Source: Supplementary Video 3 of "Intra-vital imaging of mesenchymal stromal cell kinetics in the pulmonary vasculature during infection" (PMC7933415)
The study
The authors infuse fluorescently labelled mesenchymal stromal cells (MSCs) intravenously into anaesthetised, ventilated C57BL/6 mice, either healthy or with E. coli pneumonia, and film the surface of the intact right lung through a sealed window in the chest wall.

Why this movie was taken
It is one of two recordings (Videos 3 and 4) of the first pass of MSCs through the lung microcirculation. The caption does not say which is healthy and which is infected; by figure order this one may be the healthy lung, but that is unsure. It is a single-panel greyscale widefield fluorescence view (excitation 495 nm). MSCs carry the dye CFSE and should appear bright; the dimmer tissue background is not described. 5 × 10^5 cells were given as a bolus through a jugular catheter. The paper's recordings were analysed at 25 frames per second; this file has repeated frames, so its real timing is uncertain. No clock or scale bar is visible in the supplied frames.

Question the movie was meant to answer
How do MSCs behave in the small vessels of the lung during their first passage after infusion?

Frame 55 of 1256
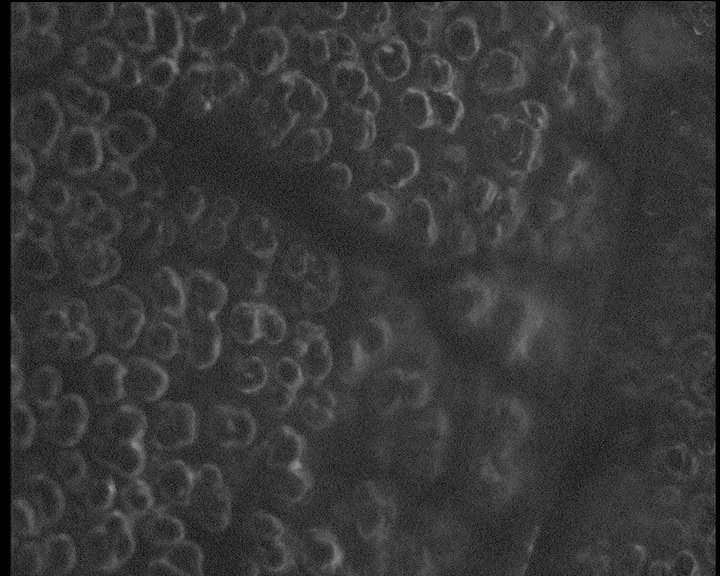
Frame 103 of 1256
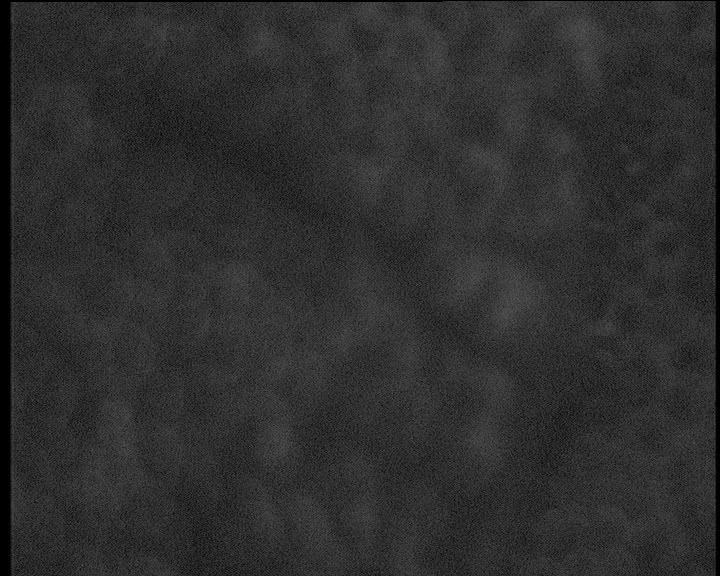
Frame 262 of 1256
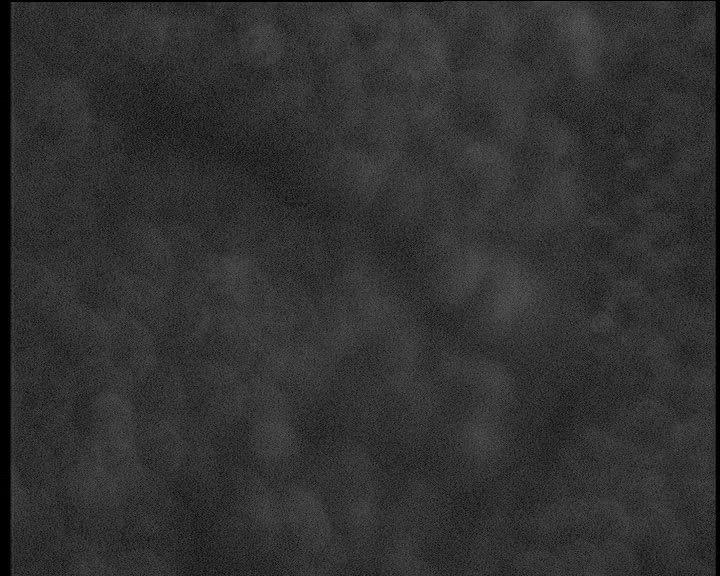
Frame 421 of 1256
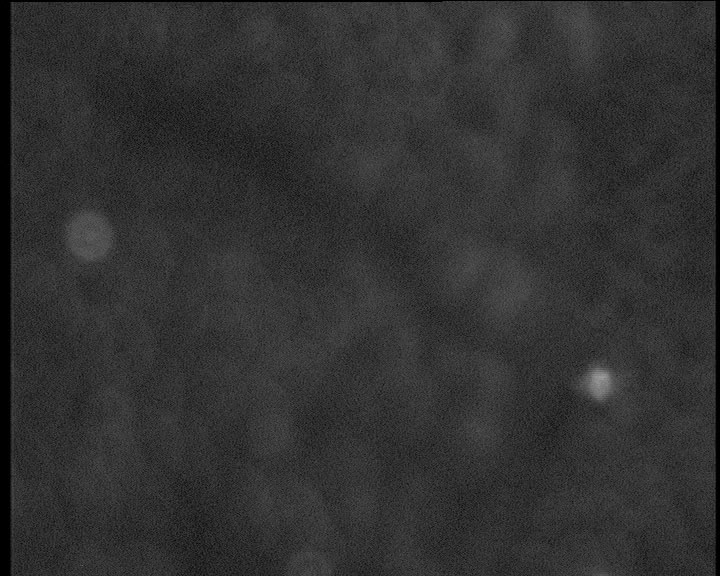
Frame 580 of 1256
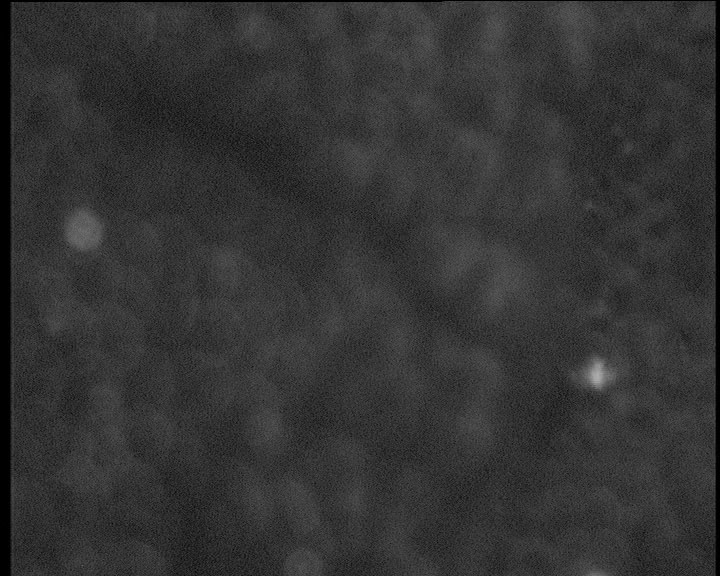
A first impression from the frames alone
One MSC arrests in two phases: fast delivery, abrupt stop, then a short settling. Seen: a CFSE-bright body enters beside the channel at 343-346, crosses about five cell widths by 352, stops, settles about half a cell width further over roughly twelve frames, then holds. Inference: a fast halt followed by a slow, self-limiting advance is what a deformable cell pushed into a narrowing vessel would do, with pressure behind it balanced by wall contact. Simple adhesion would not obviously produce a final creep of this kind. If it was fed from the channel, the channel is arterial-side. This is a single event, it overlaps ventilator motion, and the true frame rate is uncertain.

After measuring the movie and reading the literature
Some stem cells squeeze further after stopping
In 2 of 7 arrivals examined in one mouse lung, a stem cell that had just jammed in a tiny vessel slid about a third to half its width further and showed a side lobe within roughly half a second, while at least two others stopped cleanly.

The cause is untested: no plasma label, vessel wall, pressure, membrane marker or second animal is available. What is seen is 2 settling arrivals out of 7, in one lung.

When mesenchymal stromal cells are injected into a vein, most lodge in the lung. The paper says they stop abruptly because they are too large, and calls them unable to deform. Did one cell creep further after stopping?

It did. The breathing cycle is 15 frames and the ventilator ran at 100 breaths a minute, so the movie plays at about 25 frames per second. The cell is absent at 343, streaked beside the dark channel at 346, and near its final site at 352. Compared with one breath later, with neighbouring alveoli as the reference, it had 11.0, 9.2, 6.3 and 0.4 pixels to go at 352, 355, 358 and 367. Almost half of that came before the next inflation. Blurred frames between are unreliable.

A lobe also appeared on one side. Measured around the moving body, signal below it rose from 8.6 to 22.3 between 355 and 370 and then held, while signal above and to the right stayed low. This rules out spill from the shift. Total brightness is too noisy to show that dye was redistributed.

The other measurable Video 3 arrival moved 5-7 pixels and became two-lobed by 325, although one blurred frame, 319, shows no shift. Of five arrivals in Video 4, two stop within a pixel, one moves about 2, and two are uninformative. One clean stopper is already multi-spotted when first seen, so lobes need not follow slow settling. Video 4 starts in Video 3's field, so it is neither an independent animal nor an infected comparison.

The best reading is a soft body wedging into a narrowing and entering a branch. A doublet splitting between branches is the main rival: touching cells are common in the flow-chamber movie. Brief adhesion is not excluded.

The text, Fig. 3, Fig. 4 and Fig. 6, and the supplement's legends report hops, abrupt stops and later distortion, but no sub-second settling. The nearest other paper opened, PMC4770280, infers deformability from cells already lodged at 30 minutes. The two most relevant intravital studies could not be opened, so no priority is claimed. What remains is a small, real, time-resolved case of a familiar mechanical process, in two cells.

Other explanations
1. Doublet or small aggregate sorting into two branches: about 22%. For: bodies in contact are common in the flow-chamber Video 2 (different MSC preparation), and cell 1 later resolves into three spots. Against: at 355-358 cell 1 is one compact body. CFSE alone cannot decide. Still size obstruction with settling.
2. Brief adhesion with sliding, then firm hold: about 9%. Not excluded. Against: a lobe appears; the paper found no rolling.
3. Focus change making the lobe visible: about 6% for the whole finding, but higher for the lobe alone. Against: 358 is as sharp as 373 and 388, the lobe is one-sided, and the shift is separate from it.
4. Registration or ventilator artefact: about 3%. Against: same method gives under 1 px for V4D/V4E and for cell 1 after 367 in its sharp frames.
5. Inflation advancing the cell: may add to the 358-367 part, cannot explain 352-358. Contributory, not a full rival.

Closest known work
Nearest opened, PMC7933415 (source): same cells and organ; size obstruction, hops, abrupt stop, later deformation. Left as new: the sub-second settling, in 2 cells.
PMC4770280 (opened at passages): MSCs about 20 um in blood, about 10 um forms in organ capillaries taken as deformability; fragmentation of one cell at a portal venule/sinusoid junction from 30 min. 7.4 s per frame, lung seen at 30 min, so arrest was not resolved.
PMC3700384 and PMC4270897 (intravital MSC kinetics and trafficking, cited there): attempted, not in the open collection. The first is the likeliest earlier description; untested, so no priority is claimed.
PMC3287019 (abstract only): micropipette creep of single cells, fitted to mesenchymal stem cell data; same kind of mechanics, in vitro.
PMC10786721 (abstract only): cancer cells deforming in constrictions in vitro.
PMC13419584 (abstract only): neutrophil deformation in lung capillaries in vivo.

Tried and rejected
Intermediate frames: not decoded. Long comparisons of blurred inflation frames: registration fell to 0.45-0.7, not used as evidence. Direction from interlaced fields in 346: two positions about 12 px apart, field order unknown, not claimed. Constant total brightness as proof of redistribution: withdrawn, scatter is as large as the lobe's signal. Lobe as spill from the shifting body in a fixed box: tested in body-centred sectors and rejected. Three-lobed look after 430 as fragmentation: rejected, coincides with refocusing. V4C as a repeat: rejected, elongates and may be two bodies. V4A: first sharp view about 9 frames after it was moving, and another cell lands against it at 100-103. Video 4 as an infected comparison: rejected. Videos 2 and 5: no measurable lung arrival in the frames viewed.

